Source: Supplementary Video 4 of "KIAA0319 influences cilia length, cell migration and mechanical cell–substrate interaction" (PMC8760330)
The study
The authors used CRISPR-Cas9n to knock out KIAA0319, a gene associated with dyslexia that encodes a transmembrane protein, in human RPE1 retinal pigment epithelial cells. They compare knockout and wild-type cells for cilia, migration and the forces cells exert on their substrate.

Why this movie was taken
It gives a fast, detailed view of force exertion by one migrating knockout (Ex6KO) cell on a soft elastic micro-cavity; a companion movie shows a wild-type cell. Left: phase contrast. Right: displacement map of the same field from Elastic Resonator Interference Stress Microscopy (ERISM), Fourier-filtered to remove broad deformation and keep fine detail. Red is substrate pulled upward, yellow is near zero, green to blue is pushed downward (colour bar 10 to -30, unit not printed, probably nm). No fluorescent marker is shown. One frame every 5 s; printed clock 00:00 to 12:25 (min:s). Scale bar 20 µm.

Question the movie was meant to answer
Where under the cell is the substrate pulled or pushed on a fine scale, and how, if at all, do these sites change in position and strength over time?

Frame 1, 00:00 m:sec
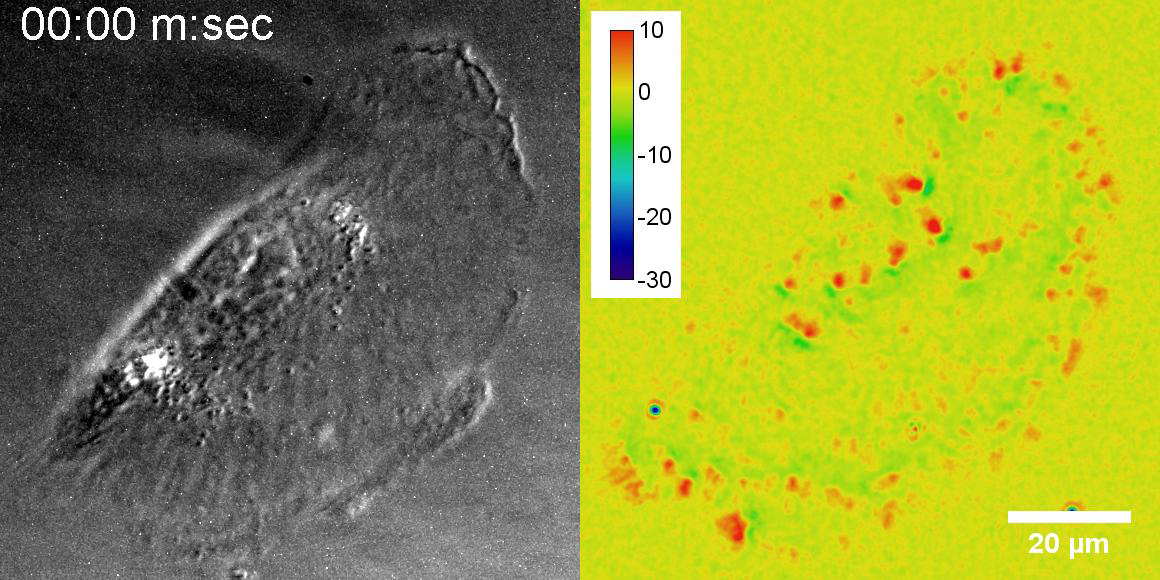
The system is one KIAA0319-knockout RPE1 cell gripping a soft elastic surface. In migrating cells of this kind, actin polymerisation pushes a thin lamella forward, integrin adhesions anchor it, and myosin II pulls on those anchors through actin bundles. Because the bundles rise into the cell at an angle, an adhesion can tilt the substrate, lifting it at its outer end and pressing it down at its inner end. Actin-rich protrusions can also push straight down, as macrophage podosomes do on the same kind of micro-cavity [PMC8196160]. ERISM reads vertical displacement, and filtering leaves only the local detail, so the movie asks where this knockout cell grips and how stable those grips are.

The cell is already spread and polarised. Its thick, granular body, with the probable nucleus and clusters of vesicles, lies along one long smooth side, while a broad, flat lamella fans out opposite, its margin ruffled at the upper end. It probably migrates toward the lamella, though one frame cannot prove it. Small upward pulls line the lamellar margin, stronger ones sit beneath the cell body, and others cluster toward the narrow lower end. Several pair with a push on their inward side, as tilting adhesions would. The isolated ringed deep spots are probably cavity defects, not pushing.

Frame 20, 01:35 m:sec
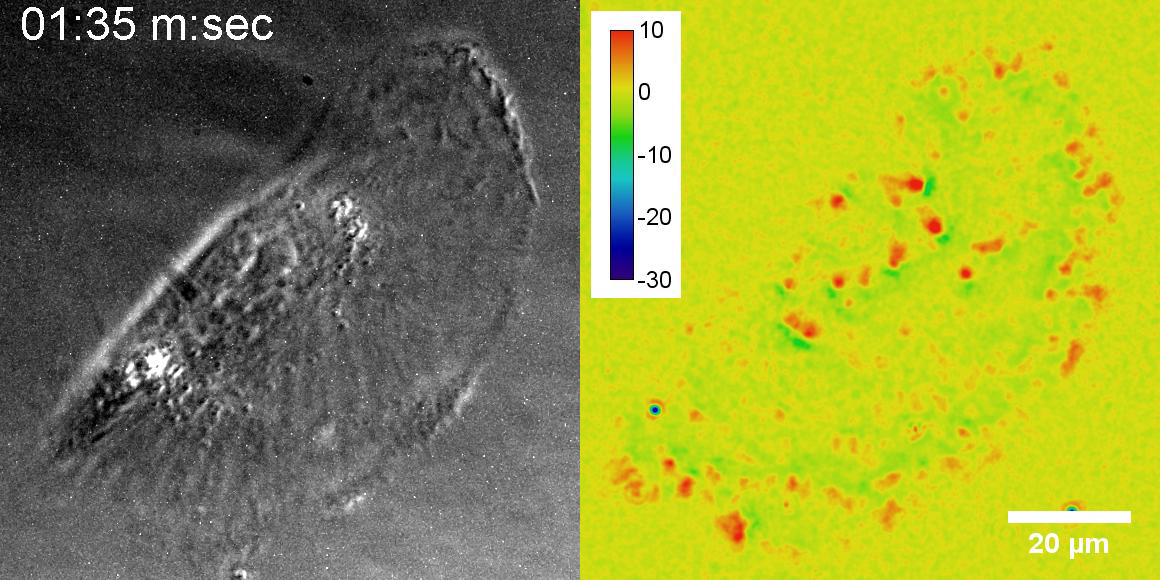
The cell keeps its main grips fixed while its edge remodels around them, a division of labour typical of mature versus young adhesions. Beneath the cell body, the strong upward pulls and their paired pushes hold both position and approximate strength for 95 s, as does the large pull at the narrow lower end. That favours long-lived adhesions under steady myosin tension, although no label identifies them.

At the lamellar margin, the pulls change within tens of seconds. The strong pair near the upper tip loses roughly a third of its lift, along with its inward push, while small pulls farther down that flank strengthen and regroup. The ruffle above them repeatedly folds inward while the edge gains about 1 µm. On the lower flank, the thick ruffle draws back steadily by about 3 µm and thins, and several weak pulls appear close to the edge there. Probably actin-driven protrusion and withdrawal are making and releasing young adhesions. The cell body has not measurably moved, so its migration direction remains unproven.

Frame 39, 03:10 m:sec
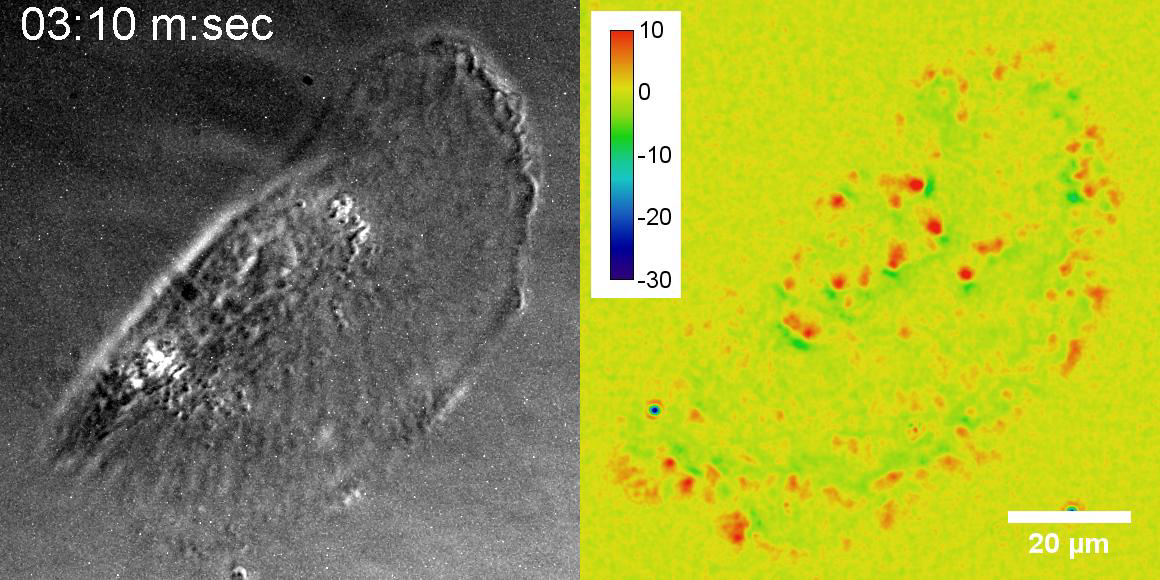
The cell spreads its ruffling down the lamellar flank while edging forward there. At first the folds are confined to the upper margin; they rear into a sharper crest around 02:05, then extend downward, and by 03:10 the flank carries a nearly continuous, crumpled rim. Successive folds arise at the edge and travel inward, yet the edge itself gains 1 to 1.5 µm near the upper end. Actin assembly is therefore probably both advancing the margin and lifting membrane that is carried back, a pattern often seen where protrusion outruns anchorage.

Just inside this rim, the substrate shows small downward pushes from about 02:00, the clearest deepening around 03:00, beside upward pulls that stay close to their earlier places. Young adhesions under actomyosin tension would produce such pairing, but an actin-rich protrusion pressing down, or the folding lamella, could also contribute. Pushes deepen slightly behind the lower margin too, where small pulls regroup.

The main grips beneath the body still hold. At the narrow end, the strongest pull has crept about half a micrometre inward and the outermost pulls have begun to weaken, an early sign that the rear may be starting to yield.

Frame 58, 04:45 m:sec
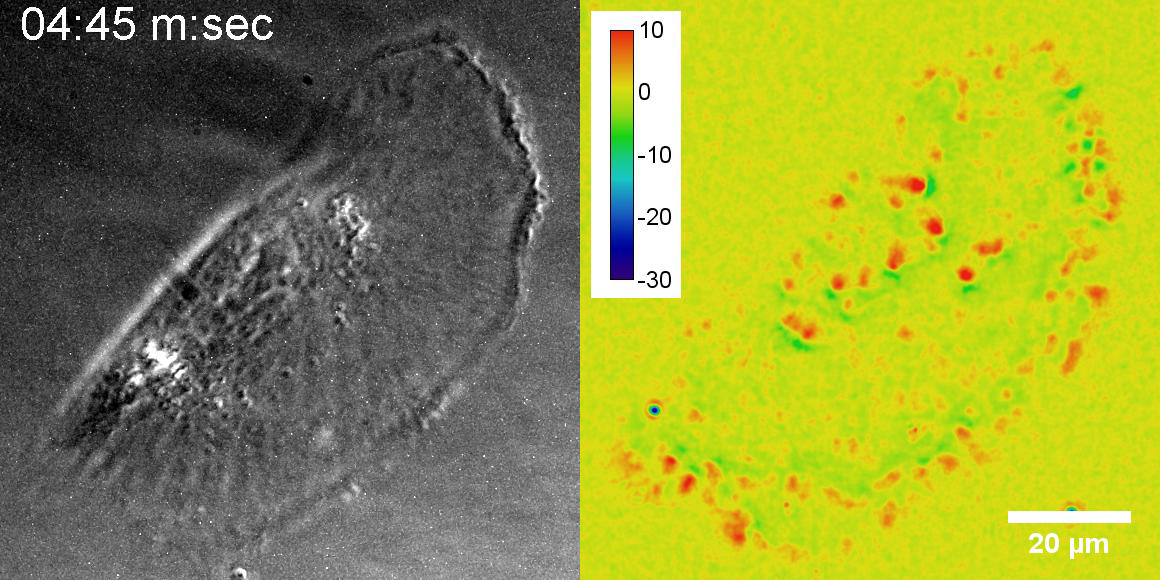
The cell keeps ruffling and slowly advancing its leading flank, while stronger local pushes develop behind it. The folds bulge outward around 03:40 and rear into another thick crest at 04:30 that narrows by 04:45. Each fold forms at the edge and moves inward at about 4 to 5 µm per minute, as expected when actin-filled folds are swept back. The edge nevertheless gains another 1 to 2 µm, so protrusion accompanies the folding.

Beneath this flank, discrete pushes deepen from about 04:00 at several fixed spots, the one nearest the upper tip having formed earlier. They sit among small pulls that largely keep their places, which argues against steady inward sliding. Tension on tilting adhesions is one explanation. However, the pushes strengthen more clearly than the pulls, so actin-rich protrusions pressing down, or pressure from the thickened rim, fit as well.

Ruffling also sharpens along the lower margin, with only a small rise in push there. The body grips persist for nearly five minutes, while the outermost pulls at the narrow end shrink by roughly 40%, and the strong pull beside them continues to creep inward.

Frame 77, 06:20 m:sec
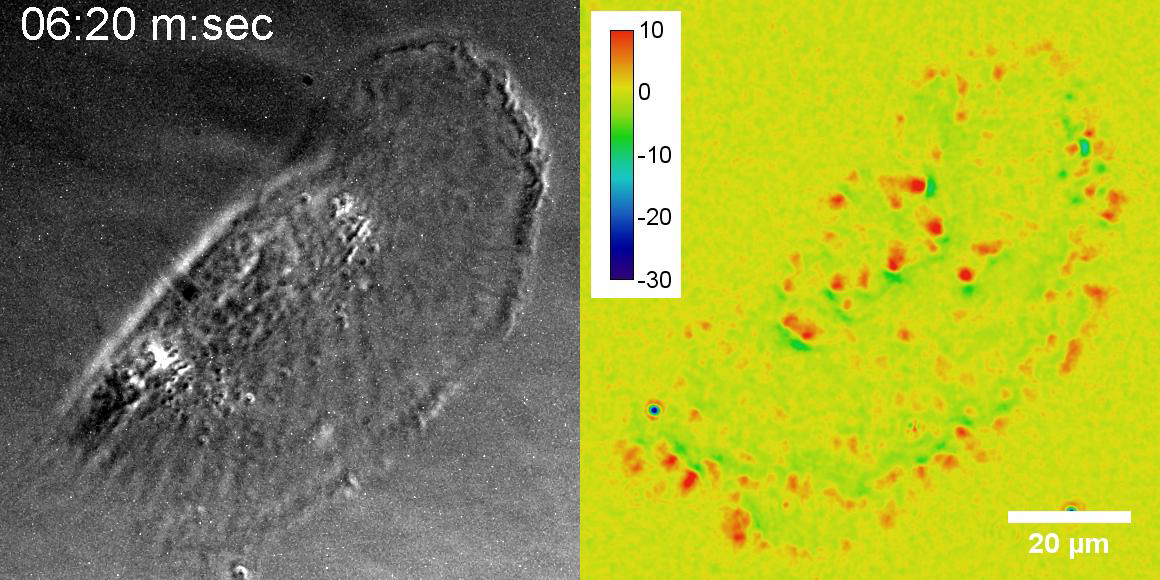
The cell shifts its pushing among closely spaced, fixed sites behind its leading flank instead of strengthening them all together. The push near the upper tip fades by about 06:05, while the deepest focus moves from one lower site, strongest around 05:00 to 05:15, to another nearer the tip that reaches about -10 on the scale from 06:00. This second push is ringed by small pulls on several sides and no single pull rises with it. It could therefore be an actin-rich protrusion pressing down as readily as a tilting young adhesion; displacement alone cannot decide.

Actin-driven folding also spreads down the flank: a small lobe emerges at its lower end by 05:30, sharpens into a crest by 05:50, and merges into a longer thick rim by 06:20. Little extra force develops beneath this new segment, so ruffling and substrate loading are not tightly coupled.

Behind the lower margin, pushes now spread and deepen and the pulls outside them strengthen, suggesting rising tension on that row. At the narrow end, the outermost pulls partly recover, but the main pull has slid 1.3 µm inward since the start and the nearby vesicles follow. The rear is beginning to be drawn in, while the body grips hold.

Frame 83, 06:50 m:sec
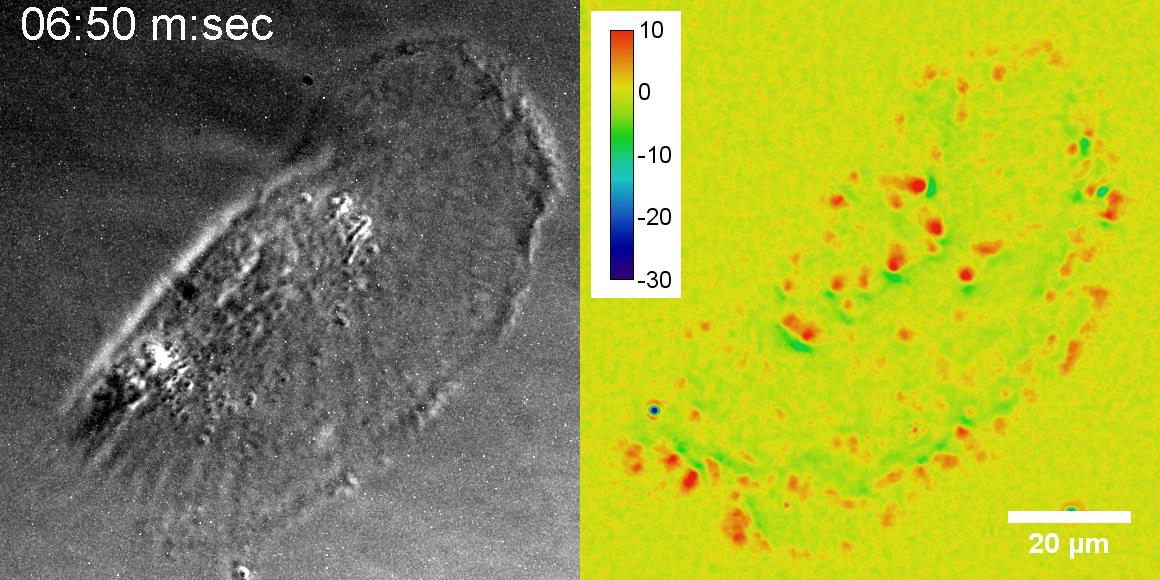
The cell makes a brief, local burst of protrusion on its upper leading flank, on top of the roughly 4 µm already gained there by gradual advance. From about 06:30 the thick crest breaks up and a thinner, paler sheet spreads ahead of it, carrying the edge up to about 2 µm outward by 06:50, with less than 1 µm nearer the tip. Actin assembly probably drives this, but at such speed the raised fold may also be unfolding forward. Lower on the flank the rim thins with little advance.

Load behind this sheet shifts again. The deep push nearer the tip holds until about 06:45, then weakens, while a site farther down and closer to the edge, weakly active around 06:00, deepens again from 06:40. This lower push lies just inward of an existing pull that strengthens with it, the pairing expected if tension rises on a tilting young adhesion. The outermost pulls do not follow the advancing edge, so the new sheet is probably still weakly anchored. The body grips hold, and the pulls at the narrow end remain strong as they creep inward.

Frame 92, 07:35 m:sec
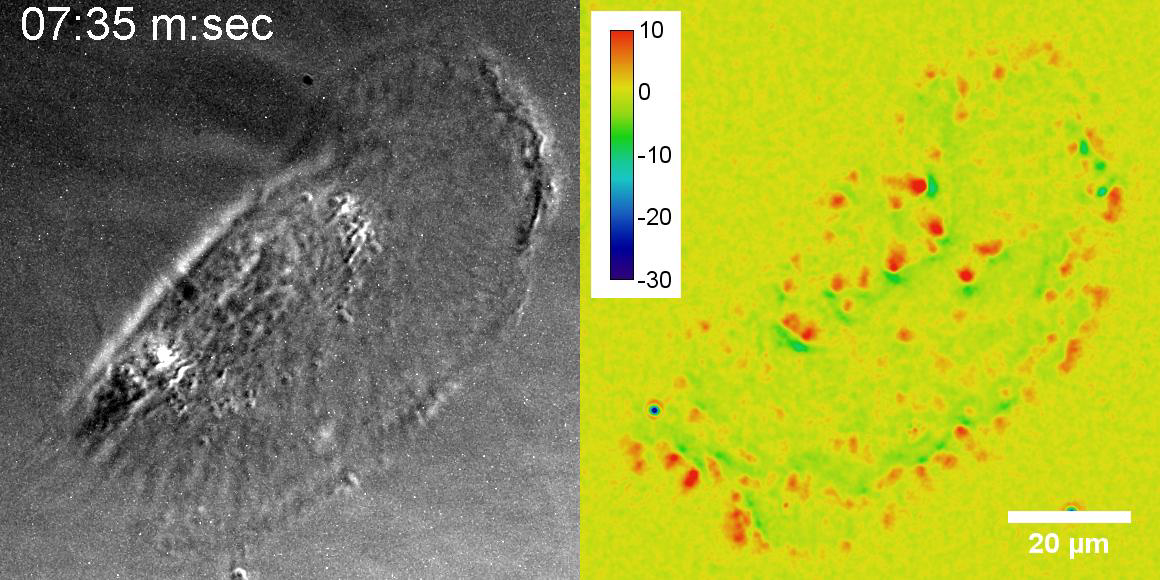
The cell stops advancing on its upper leading flank and folds the new sheet back into a ruffle. By 07:00 a thick, sharp crest replaces much of the thin sheet, and it stays heavy until about 07:20. Then the crest's lower part smooths into a narrow ridge, and a pale, thin margin reappears outside it by 07:30 to 07:35. The outer edge ends within about a micrometre of where it began, so the earlier gain is largely kept but not extended. This fits actin still assembling at an edge too weakly anchored to turn it all into advance.

Behind the crest, a new push develops between the two existing ones from about 07:05, while the lower one stays deepest to 07:30 together with a stronger pull just outside it. That lower pair behaves like one tilting adhesion under more tension. The middle push has no such partner and could be a separate actin protrusion. Lower on the flank, the ruffle flattens almost completely, yet the pulls there persist, further evidence that folding is not what generates them. The body grips hold, while the strong narrow-end pulls keep their strength and continue their slow inward creep.

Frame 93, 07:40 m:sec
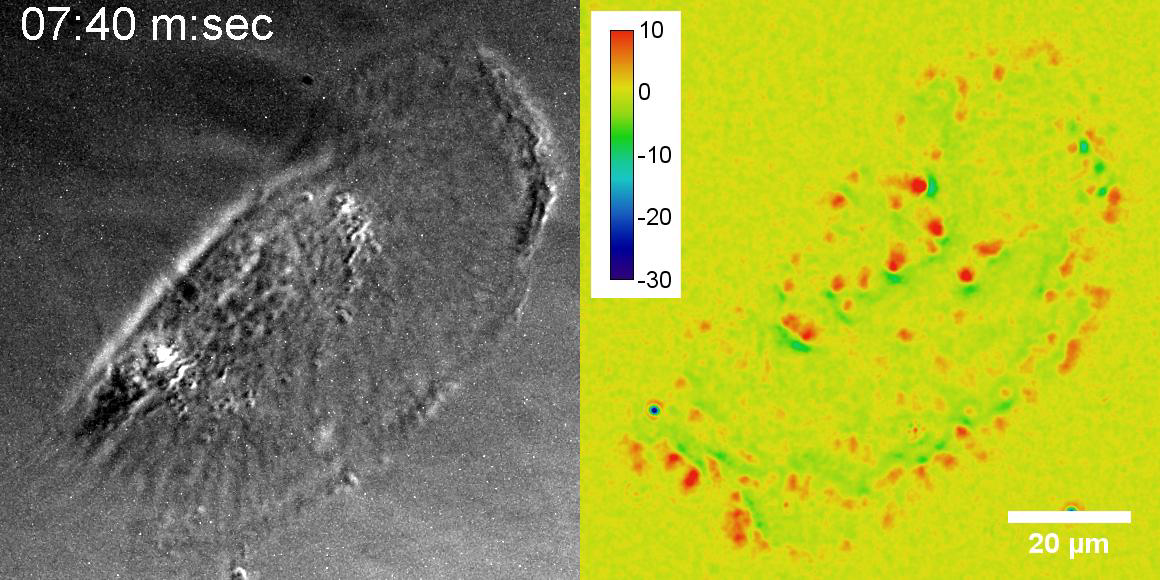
The cell holds its overall grip over these 5 s, and any real change is confined to the upper leading flank. The narrow ridge there becomes rougher and more broken, with the pale margin still outside it and no clear further advance, so actin is probably still reshaping the folded sheet. The lowest push behind it and the pull just outside it both look slightly weaker. A drop in tension on one tilting adhesion would weaken both together, but a change this small over one frame could be fluctuation.

Beneath the body and at the narrow end, the pulls and their paired pushes do not measurably change, and the vesicle clusters stay put. Fine striations fan from the body toward the force-bearing lower margin. They may be actin bundles or membrane folds aligned with tension, but they look clearer here partly because the image contrast shifts, so they are not evidence of new contraction.

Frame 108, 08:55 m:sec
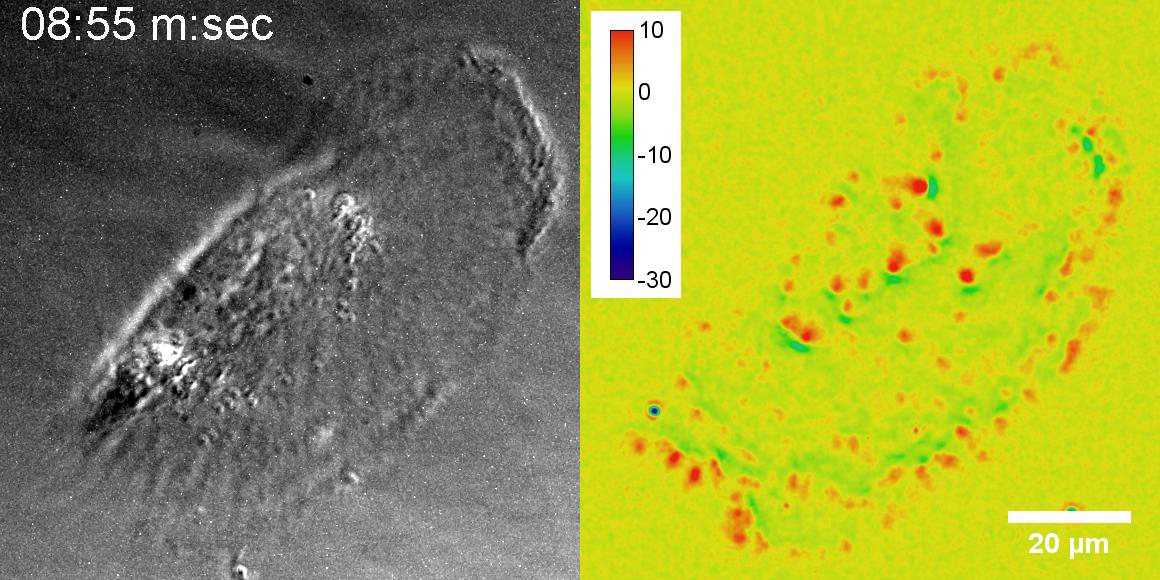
The cell keeps ruffling its upper leading flank but now confines the folds more sharply, while the flank below goes quiet. The crest thickens again by 07:50, then spreads inward into broader, rougher folds. By about 08:20 its lower end stops abruptly, and the thin rim that had continued down the flank has largely flattened. The edge gains less than about a micrometre, so most of the actin assembly here is folding membrane.

Behind the crest, the pushes fluctuate and end up concentrated nearer the tip. The lowest push halves by 07:50, recovers to about -10 by 08:30, then almost vanishes by 08:50, while the pull outside it keeps most of its strength. The dip at 07:40 was therefore a fluctuation, and the final loss was not a paired release of one adhesion. The two upper pushes deepen meanwhile, the one nearest the tip after its own dip around 08:00.

At the narrow end, the outermost pull shrinks while the stronger pulls just inward slide about 0.8 µm farther in without weakening, and the vesicle cluster moves with them. The rear is retracting faster than before. The body grips hold, their pushes slowly deepening.

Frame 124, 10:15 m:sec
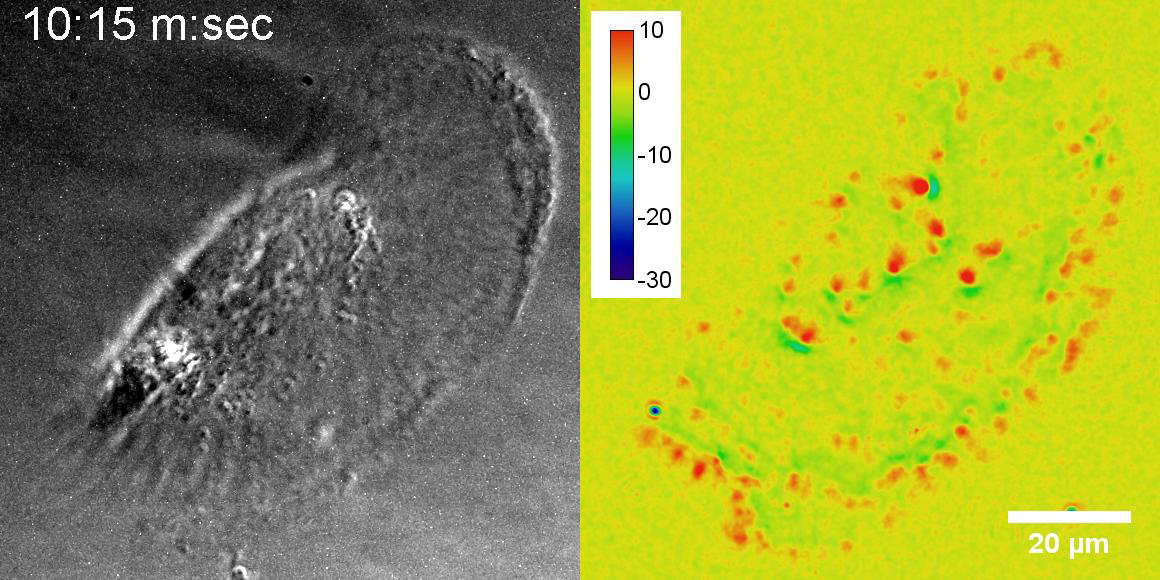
The cell starts to draw its rear in visibly, while it unloads the sites near its upper tip and its folding spreads back down the leading flank. At the narrow end, the strong pull slides another 1.3 µm inward, the pull beside it weakens as it moves, and the outermost pulls remain faint. The vesicle cluster shifts about a micrometre in the same direction, nearly 4 µm since the start, so the rear of the cell body has moved. Myosin-driven retraction with adhesions sliding or remodelling is the likely cause. The deeper body grips keep their positions within about a micrometre.

The two upper pushes stay strong to about 09:10 and then gradually lose around half their depth by 10:15. No neighbour takes over, so local pushing has dropped overall. The small pulls around them persist but regroup.

The ruffle smooths into a narrower rim, and from about 09:35 its lower end runs roughly 10 µm farther down the flank that had gone quiet. The edge near the tip gains 1 to 1.5 µm, while the bulge below stalls. No matching push forms beneath the new rim.

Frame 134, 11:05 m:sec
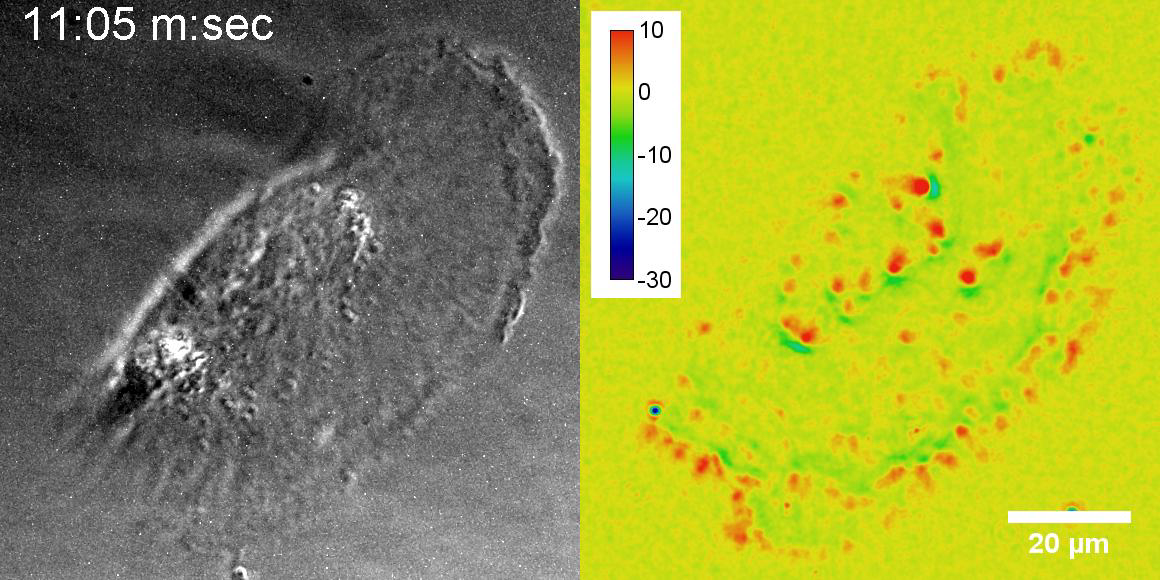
The cell keeps retracting its rear while the sites near its upper tip stay lightly loaded and actin-driven folding moves farther down the leading flank. At the narrow end, the strong pull slides about 0.8 µm more in 50 s, roughly 1 µm per minute, and its neighbour weakens while moving the same way. The vesicle cluster follows. Adhesions there are probably being dragged or remodelled under tension.

Of the two remaining pushes near the tip, the lower one fades, while the upper contracts to a small spot that deepens slightly to about -6 at 11:00. Pushing has therefore not returned to the whole row, though one site is still active.

The ruffle's smooth rim grows more jagged, and its lower end creeps roughly 3 to 4 µm farther along the flank, rearing into a short, sharp crest from about 10:50. The edge gains at most about a micrometre. No comparable push forms beneath this crest, so a thick fold alone does not press measurably on the substrate. That argues against ruffle pressure as the source of the earlier pushes, but leaves both tilting adhesions and actin protrusions possible.

The body grips hold their positions and paired pushes.

